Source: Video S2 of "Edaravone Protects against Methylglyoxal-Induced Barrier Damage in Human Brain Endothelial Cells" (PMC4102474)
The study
The authors expose cultured human brain endothelial cells (hCMEC/D3 line), a simple model of the blood-brain barrier, to methylglyoxal, a reactive carbonyl compound, with or without edaravone, a free radical scavenger drug. They measure viability, barrier function and cell shape.

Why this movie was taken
To follow the shape of living cells without labels during treatment. Cells on a collagen-coated glass-bottom dish receive 600 µM methylglyoxal and 3 mM edaravone together; a companion movie shows methylglyoxal alone. Images are digital holographic phase contrast, displayed as one tilted 3D surface. There is no fluorescent marker: colour reports optical height, from black (-0.98 µm) through cyan to white (10.60 µm). The lateral scale runs to 281.5 µm. The same area was imaged every 30 min until 4 hours (9 frames); no clock is printed. Both videos share one caption; this file was matched to the co-treatment by file order.

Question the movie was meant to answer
Does the shape, spread area or height of the cells change over the treatment, and if so, how and in which cells?

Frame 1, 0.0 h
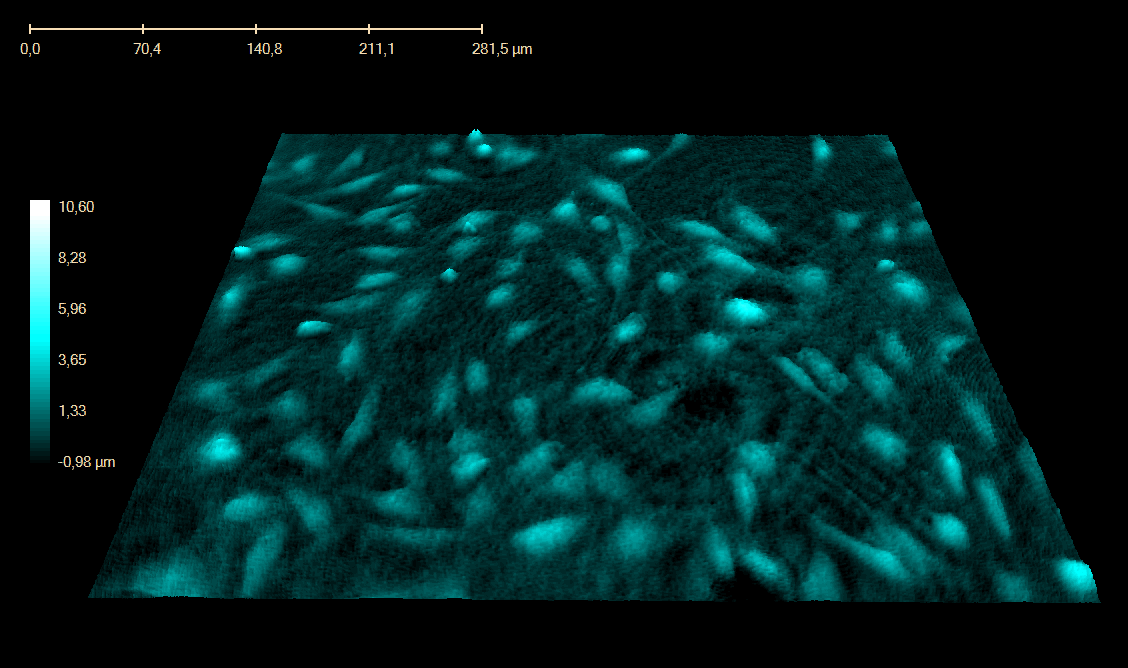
These human brain endothelial cells model the lining of brain capillaries, where flat cells are sealed edge to edge by tight and adherens junctions and held down on matrix, here collagen, by integrins. Cortical actin and actomyosin tension balance those attachments and keep each cell thin and spread. Methylglyoxal, a by-product of glycolysis, modifies arginine and, less often, lysine residues on proteins and, in other work, raises oxidative stress [PMC10594715]. Damage to cytoskeleton, junctions or adhesions could let cells retract and round up. Edaravone scavenges radicals and may also react with carbonyls, so the test is whether cells receiving both keep their shape.

At the start most cells are attached and spread. Their spindle or oval mounds, mostly peaking at about 2–3 µm in optical height, are probably the nucleus and surrounding cytoplasm, while the thin peripheral lamellae barely rise above the background. Cell borders therefore cannot be traced, and junctional integrity cannot be judged. Neighbours share an orientation in places, as in a crowded endothelial culture. A few cells are already compact and taller, up to about 5.5 µm, possibly mitotic, loosely attached or dying; this is baseline variety, not yet a drug response. Optical height also depends on refractive index, so a brighter cell may be denser as well as thicker.

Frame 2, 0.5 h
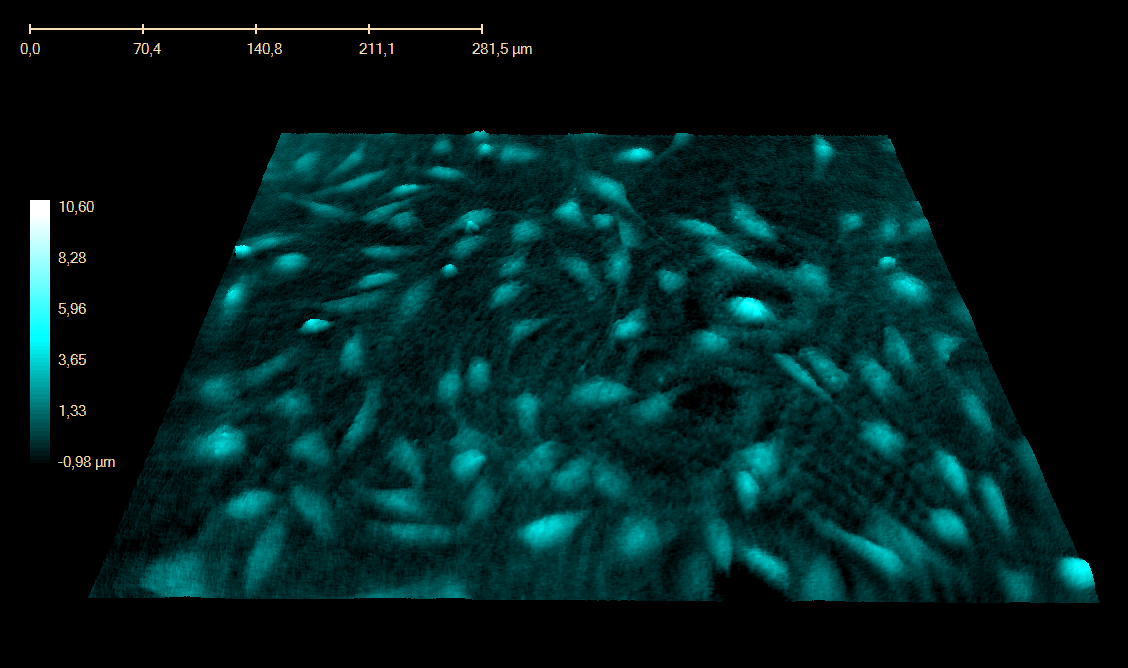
Most endothelial cells keep their footing over the first half hour. Nearly every spindle or oval mound can be matched to the same cell, with similar length, orientation and optical height, so adhesion to collagen and cortical tension are still broadly in balance. The fainter interference texture makes some cell bodies look sharper, which need not mean that they have thickened.

The clearest exception is one spindle cell beside a rounder neighbour in the right half of the field: its tapered end draws in and its body becomes shorter and more compact. Actomyosin contraction with release of trailing adhesions could do this, as in ordinary migration, so one cell is not evidence of injury. The tallest cell was already compact at the start and remains so.

Methylglyoxal can begin modifying proteins quickly, but structural damage may take longer to accumulate. This early stability therefore cannot yet be credited to edaravone.

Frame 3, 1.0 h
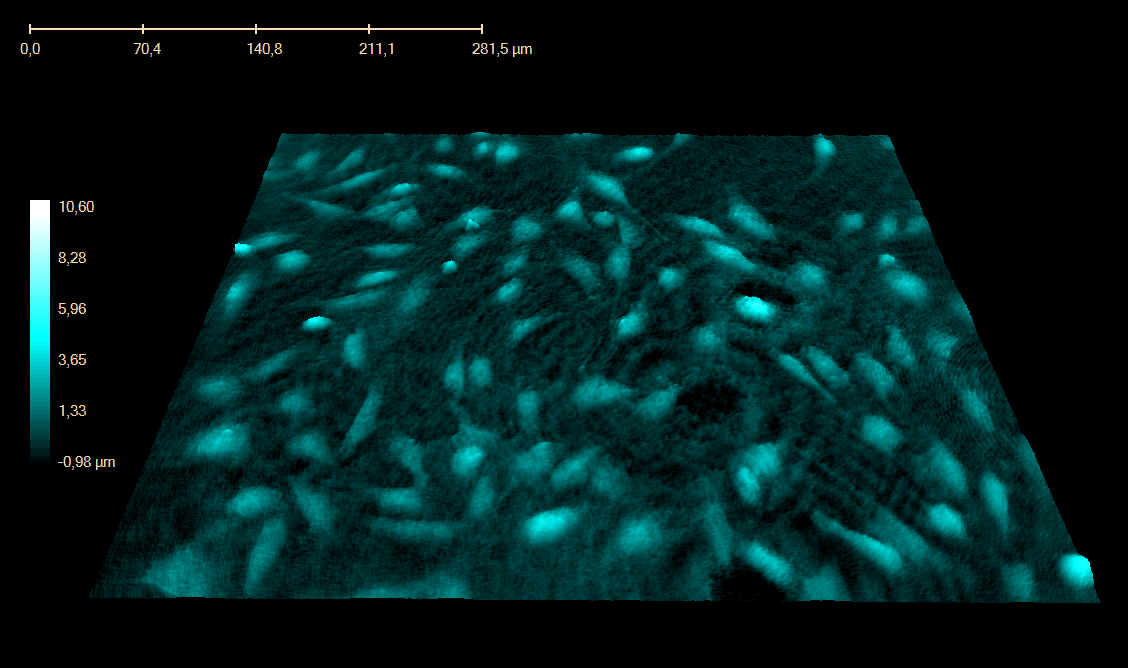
The endothelial layer is still holding its shape at one hour: most cells keep their position, orientation and optical height, so adhesion to collagen and cortical tension remain broadly balanced. The small changes go both ways. In the lower middle of the field, one tall cell draws in its tapered end and becomes more oval, and a small cell near the tallest one becomes more compact. Not far from the oval cell, a spindle cell flattens and lengthens, and a narrow cell near the right edge looks broader and lower.

This mixture fits ordinary turnover of adhesions and actomyosin contraction in individual cells better than a shared collapse of the cytoskeleton. The tallest cell stays compact, with no sign of spreading or detaching. The low patch in the centre looks darker, but neighbouring cells do not visibly retreat from it, so a shift in the phase background is as likely as a widening gap. Without the companion movie, this stability cannot be assigned to edaravone.

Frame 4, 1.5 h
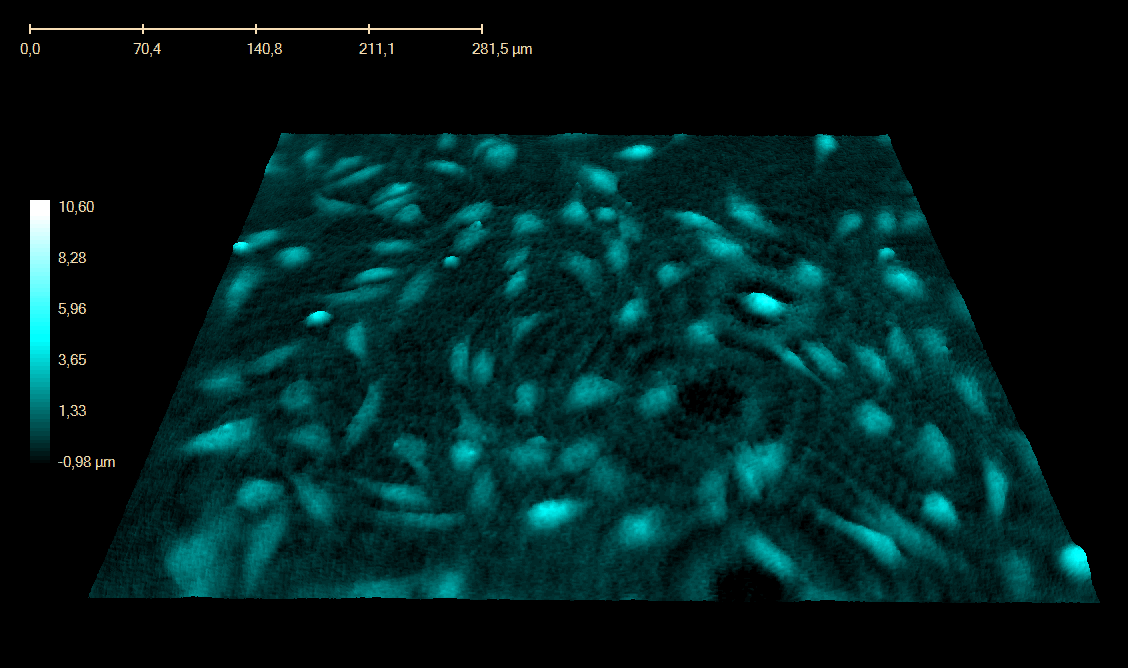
Individual endothelial cells are still remodelling without a shared retreat: most remain attached, spread and similar in optical height at 1.5 h. Near the left edge two cells extend rather than contract. A plump, nearly round cell there draws out a long outer taper, and the spindle above it becomes longer and lower, its peak falling from about 3.1 to 2.5 µm. In the right half of the field, two touching mounds that were distinct at one hour now form one broad, notched and somewhat lower mound. The cells have probably pressed together or partly overlapped as they spread; fusion cannot be inferred without visible membranes.

Nearby, a narrow spindle cell shows a shorter central body, but a faint strand now runs on from its upper end, either its own thin protrusion or a neighbour's. A cell just left of the merged pair becomes shorter and broader. The tallest cell stays tall but now looks more tapered than oval, so it is not progressively rounding up.

Protrusion, local adhesion turnover and actomyosin contraction probably explain these opposing changes, and cytoskeletal control appears preserved. Junction integrity remains unseen.

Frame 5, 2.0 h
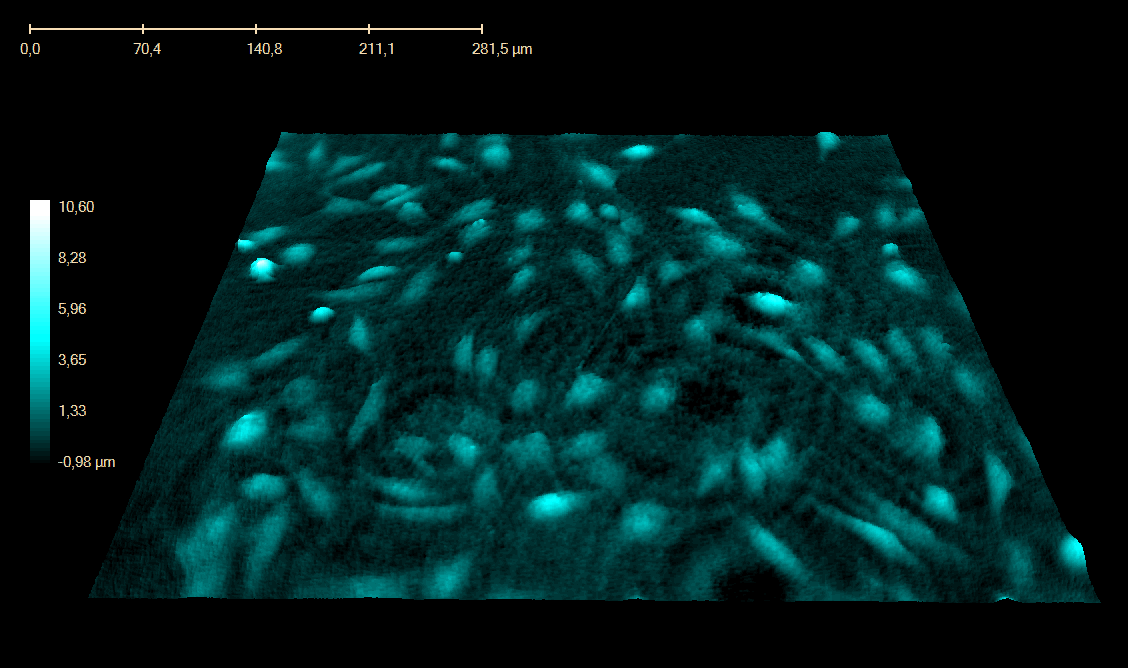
One endothelial cell near the left edge rounds up abruptly, the sharpest shape change so far, while most of the layer stays spread. A low spindle at 1.5 h is gone from its place, and beside it stands a compact, near-spherical body, so the peak rises from about 2.5 to nearly 9 µm. The cell probably released adhesions while cortical actomyosin tightened. Entry into mitosis could do this within 30 minutes, but so could injury-driven retraction; division, respreading or loss would help tell them apart. Below it, the cell that had drawn out a long taper pulls it in again and becomes a taller oval, at about 4 µm. That is mostly a return to its earlier plump form rather than a second rounding.

The merged pair in the right half shows two peaks again, which favours pressing or overlap over fusion. Near the centre, a tapered cell has advanced past its neighbours and leaves a thin straight strand along its path, probably a retraction fibre behind a migrating cell. Crawling needs working adhesions and contractility.

With neighbours of the rounded cell largely unchanged, there is no general cytoskeletal collapse.

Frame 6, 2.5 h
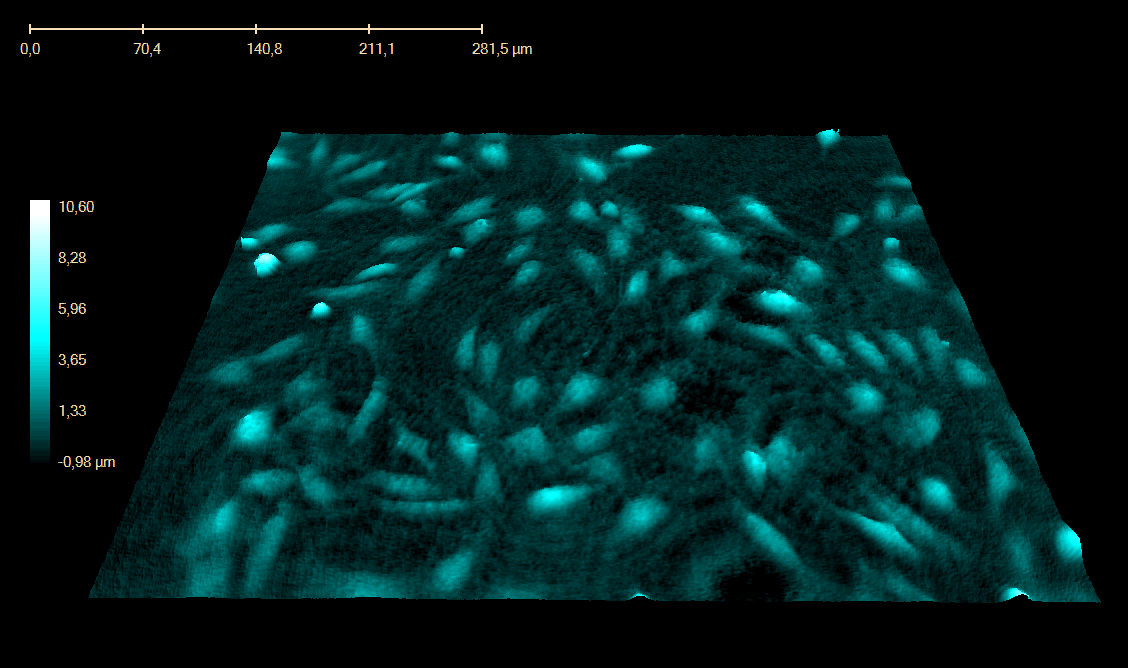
Several separate endothelial cells now draw up, though most of the layer still holds its spread, oriented form at 2.5 h. In the right half of the field, the two cells that had pressed together diverge: the left one becomes narrower and distinctly taller, from about 3.1 to 4.3 µm, while its partner stays broad and low. This supports two separate cells, the left probably contracting as its adhesions loosen. The cell just to their left becomes lower and more diffuse, so contraction is not spreading through that group.

Farther up on the right, a long spindle shortens and rises from about 2.9 to 4.0 µm. Near the left edge, the near-spherical cell stays tall, a small compact cell inward of it rises from about 4.6 to 6.4 µm, and the oval cell becomes more compact. None has divided, respread or been lost, so mitosis and injury both remain possible.

The cell near the centre moves farther along its path and becomes a slim oval. The strand behind it has faded, probably a retraction fibre withdrawn or fallen below detection.

Most cells evidently still keep cortical tension and collagen adhesion in balance, but edaravone's contribution cannot be judged here.

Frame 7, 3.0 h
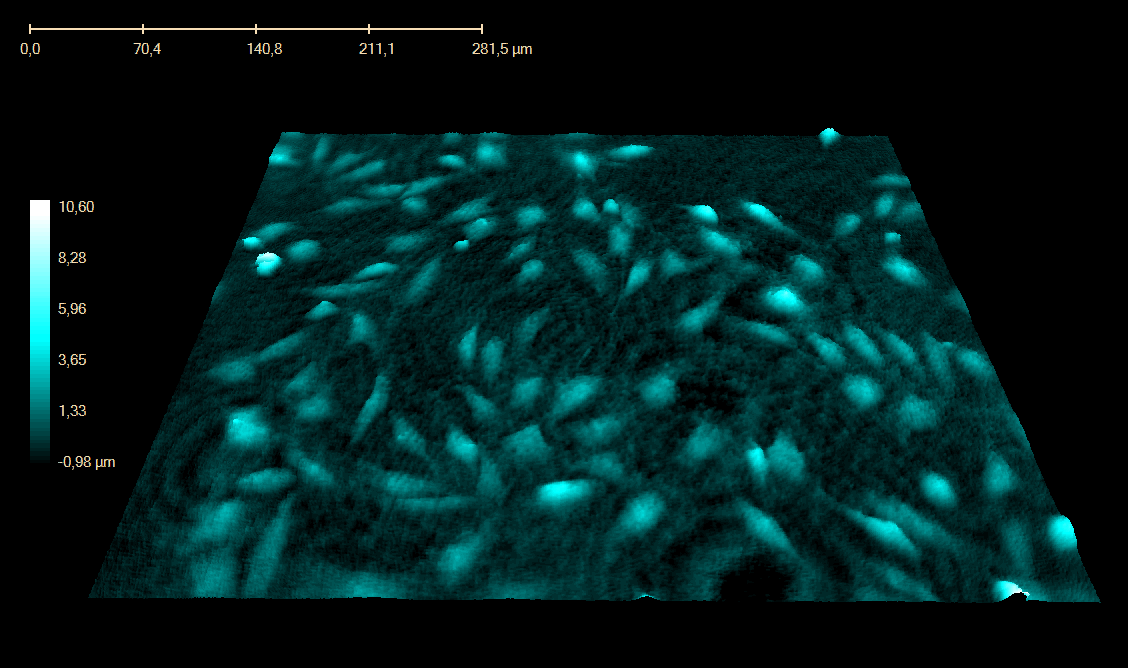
Two neighbouring endothelial cells in the upper right contract clearly. One draws into a compact body as its peak climbs from about 4.2 to 5.9 µm; the other, a spindle, keeps a tail but rises from about 4.0 to 5.2 µm over a smaller footprint. The spindle's optical volume hardly changes, which fits the same material gathered into a smaller base by actomyosin tension. The long-standing tall cell below them also becomes rounder.

Contraction is reversible in at least one cell. Near the left edge, the small compact cell flattens from about 6.4 to 2.9 µm and broadens, probably by forming new adhesions to collagen as cortical tension relaxes. That argues against irreversible injury in this cell; no daughter pair is resolved, so exit from mitosis is unproven. The larger near-spherical cell stays tall with an uneven top, and the oval cell below changes little.

Near the right edge, a spindle draws in its ends to become oval, while a broad cell above it stays low with a faint tail. The row of aligned spindles holds its arrangement, so the layer still shows local remodelling rather than a shared collapse.

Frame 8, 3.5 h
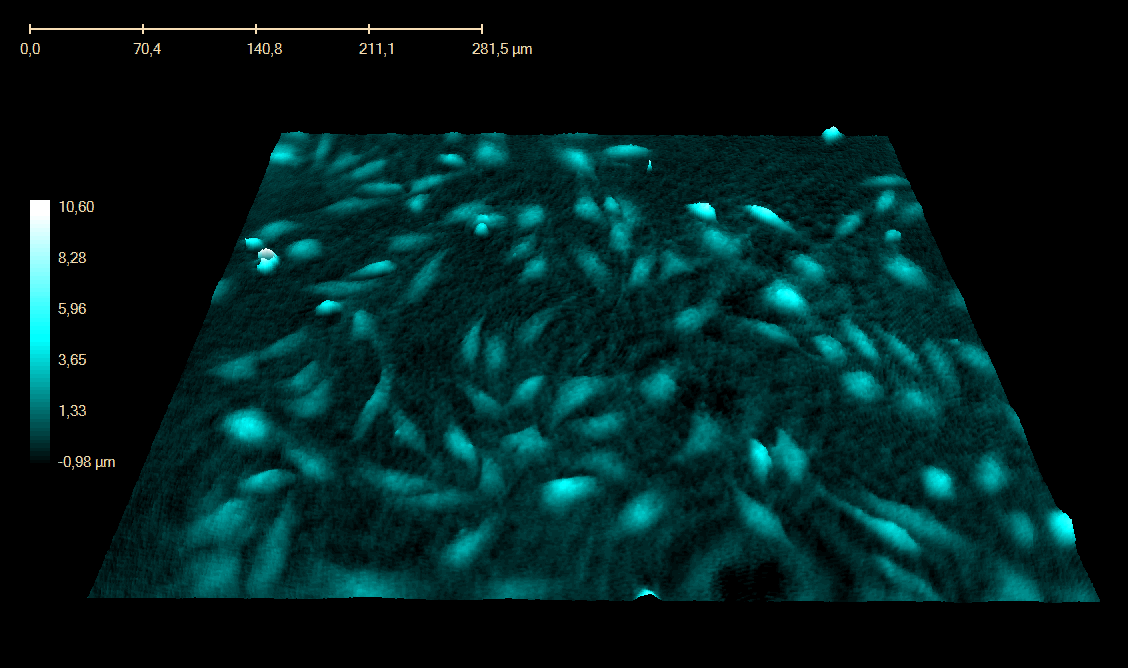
The two contracted endothelial cells in the upper right keep rising, to about 7.1 and 6.4 µm, and stand out from low neighbours that share the same medium. Their sustained tightening could be early injury, adhesion loss or, for the more compact one, mitotic rounding; nothing here reports which.

Near the left edge, the small cell that had flattened at 3.0 h is compact again, back from about 2.9 to 4.5 µm, so its recovery was not sustained. The oval cell becomes more rounded at nearly the same height. The near-spherical cell remains tall for a third interval without dividing visibly, its top now split by a step; brief mitotic rounding is less likely, though not excluded.

In the lower right, one low, elongated cell shortens into an oval and thickens from about 1.3 to 2.1 µm, while the oval and compact cells above it change little. Close by, two long spindles keep their extended tapers, and the aligned row persists, with its first cell shorter and the next two slimmer. Such mixed responses argue against a general cytoskeletal collapse.

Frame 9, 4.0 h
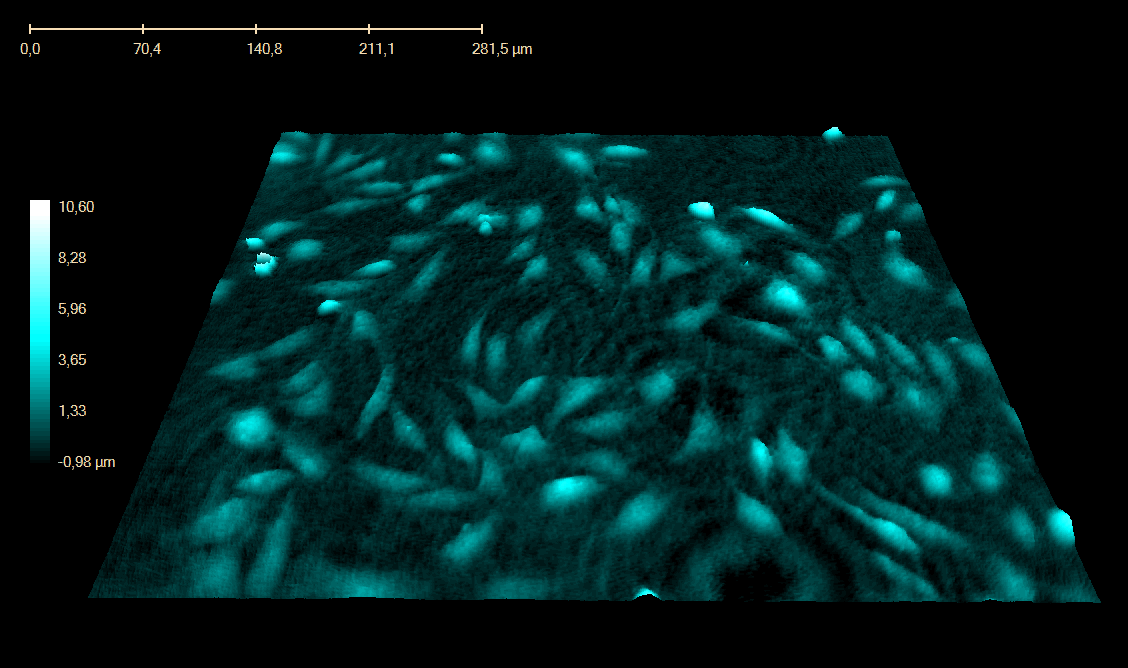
The endothelial layer ends the four hours still largely attached and spread, and this last half hour changes it least. In the upper right, one contracted cell becomes still more compact, peaking near 7.5 µm. Its spindle neighbour stays at about 6.3 µm and lengthens slightly, keeping its tail, so the pair are contracted but not detached within the movie. In the lower right, the ovals hold their shape without rounding further, and the two long spindles keep their tapers. Nearby, one spindle draws in both pointed ends and becomes a plump oval, while a cell below the aligned row keeps a small peak within a low, diffuse skirt. Adhesion release and protrusion still coexist.

At the left edge, the near-spherical cell remains tall without visible division or respreading two hours after rounding. Lasting detachment or injury now seems likelier than normal mitosis, though mitotic arrest is possible. The small cell near it stays compact at about 5 µm.

Most cells probably retain working adhesions and cortical tension. This field alone cannot show whether edaravone preserved them, and barrier integrity remains unseen.

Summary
Brain endothelial cells stay thin by balancing integrin attachment to collagen against cortical actomyosin tension. Methylglyoxal could upset that balance by modifying proteins and raising oxidative stress, which edaravone may counter. Here, with both compounds present, most cells stayed attached and spread for four hours. At 0–1.0 h they largely held their shape, while a few shortened or flattened. At 1.5 h two touching neighbours pressed together, then separated by 2.5 h. At 2.0 h a low spindle near the left edge rounded up sharply, from about 2.5 to nearly 9 µm, and it was still tall at 4.0 h. A small compact cell nearby rose to about 6.4 µm at 2.5 h, flattened to 2.9 µm at 3.0 h and was compact again at 4.0 h. Between 2.5 and 4.0 h two neighbouring upper-right cells contracted strongly, from about 4 to 7.5 and 6.3 µm, while some lower-right cells shortened into low ovals and two long spindles kept their tapers. Adhesion turnover and contraction probably explain this mixture; no shared collapse occurred.

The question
The movie answers partly. Shape and height do change, but in individual cells: rounding near the left edge (2.0–4.0 h), contraction in the upper right (2.5–4.0 h) and shortening in the lower right (3.0–4.0 h). The median mound peak barely moves, from about 2.3 to 2.6 µm, while mounds above 5 µm increase from about 2 to 7 of nearly 100. The area standing above 1 µm stays near 14%, but true spread area is not resolved, because thin lamellae merge with the background. In the companion field given methylglyoxal alone, the median peak rises from about 3.1 to 5.6 µm and mounds above 5 µm from about 25 of 87 to 37 of 68, with far more rounding. That fits protection by edaravone, but the companion field already had more tall cells in its first frame. With one field each and no untreated or edaravone-only control, the difference cannot be firmly assigned. Junctions and barrier function are not visible.

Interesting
1. The cell that rounded at 2.0 h has an uneven top at 3.0 h and a stepped, almost double peak at 3.5–4.0 h. It could be blebbing, dying or dividing late, but tall cells in the companion movie also have jagged tops, so a phase-unwrapping error on a steep peak is quite likely. I am confident of the rounding, not of its cause. A chromatin dye with annexin V, imaged every few minutes, would distinguish these.

2. Compact cells can flatten and contract again, as the small left-hand cell does between 2.0 and 4.0 h. This suggests reversible tension or adhesion rather than committed death. I am moderately sure, since density also affects optical height. Live actin and paxillin markers, with Rho-kinase inhibition, would test it.

3. One cell near the centre moves more than its own body length past its neighbours between 1.0 and 4.0 h, with a thin straight strand behind it that is clearest at 2.0 h, probably a retraction fibre. Working adhesion turnover and contractility therefore persist in at least this cell under both compounds. I am confident of the movement and moderately sure of the strand's nature. A membrane or integrin label would test it, with migration compared in treated and untreated cultures.

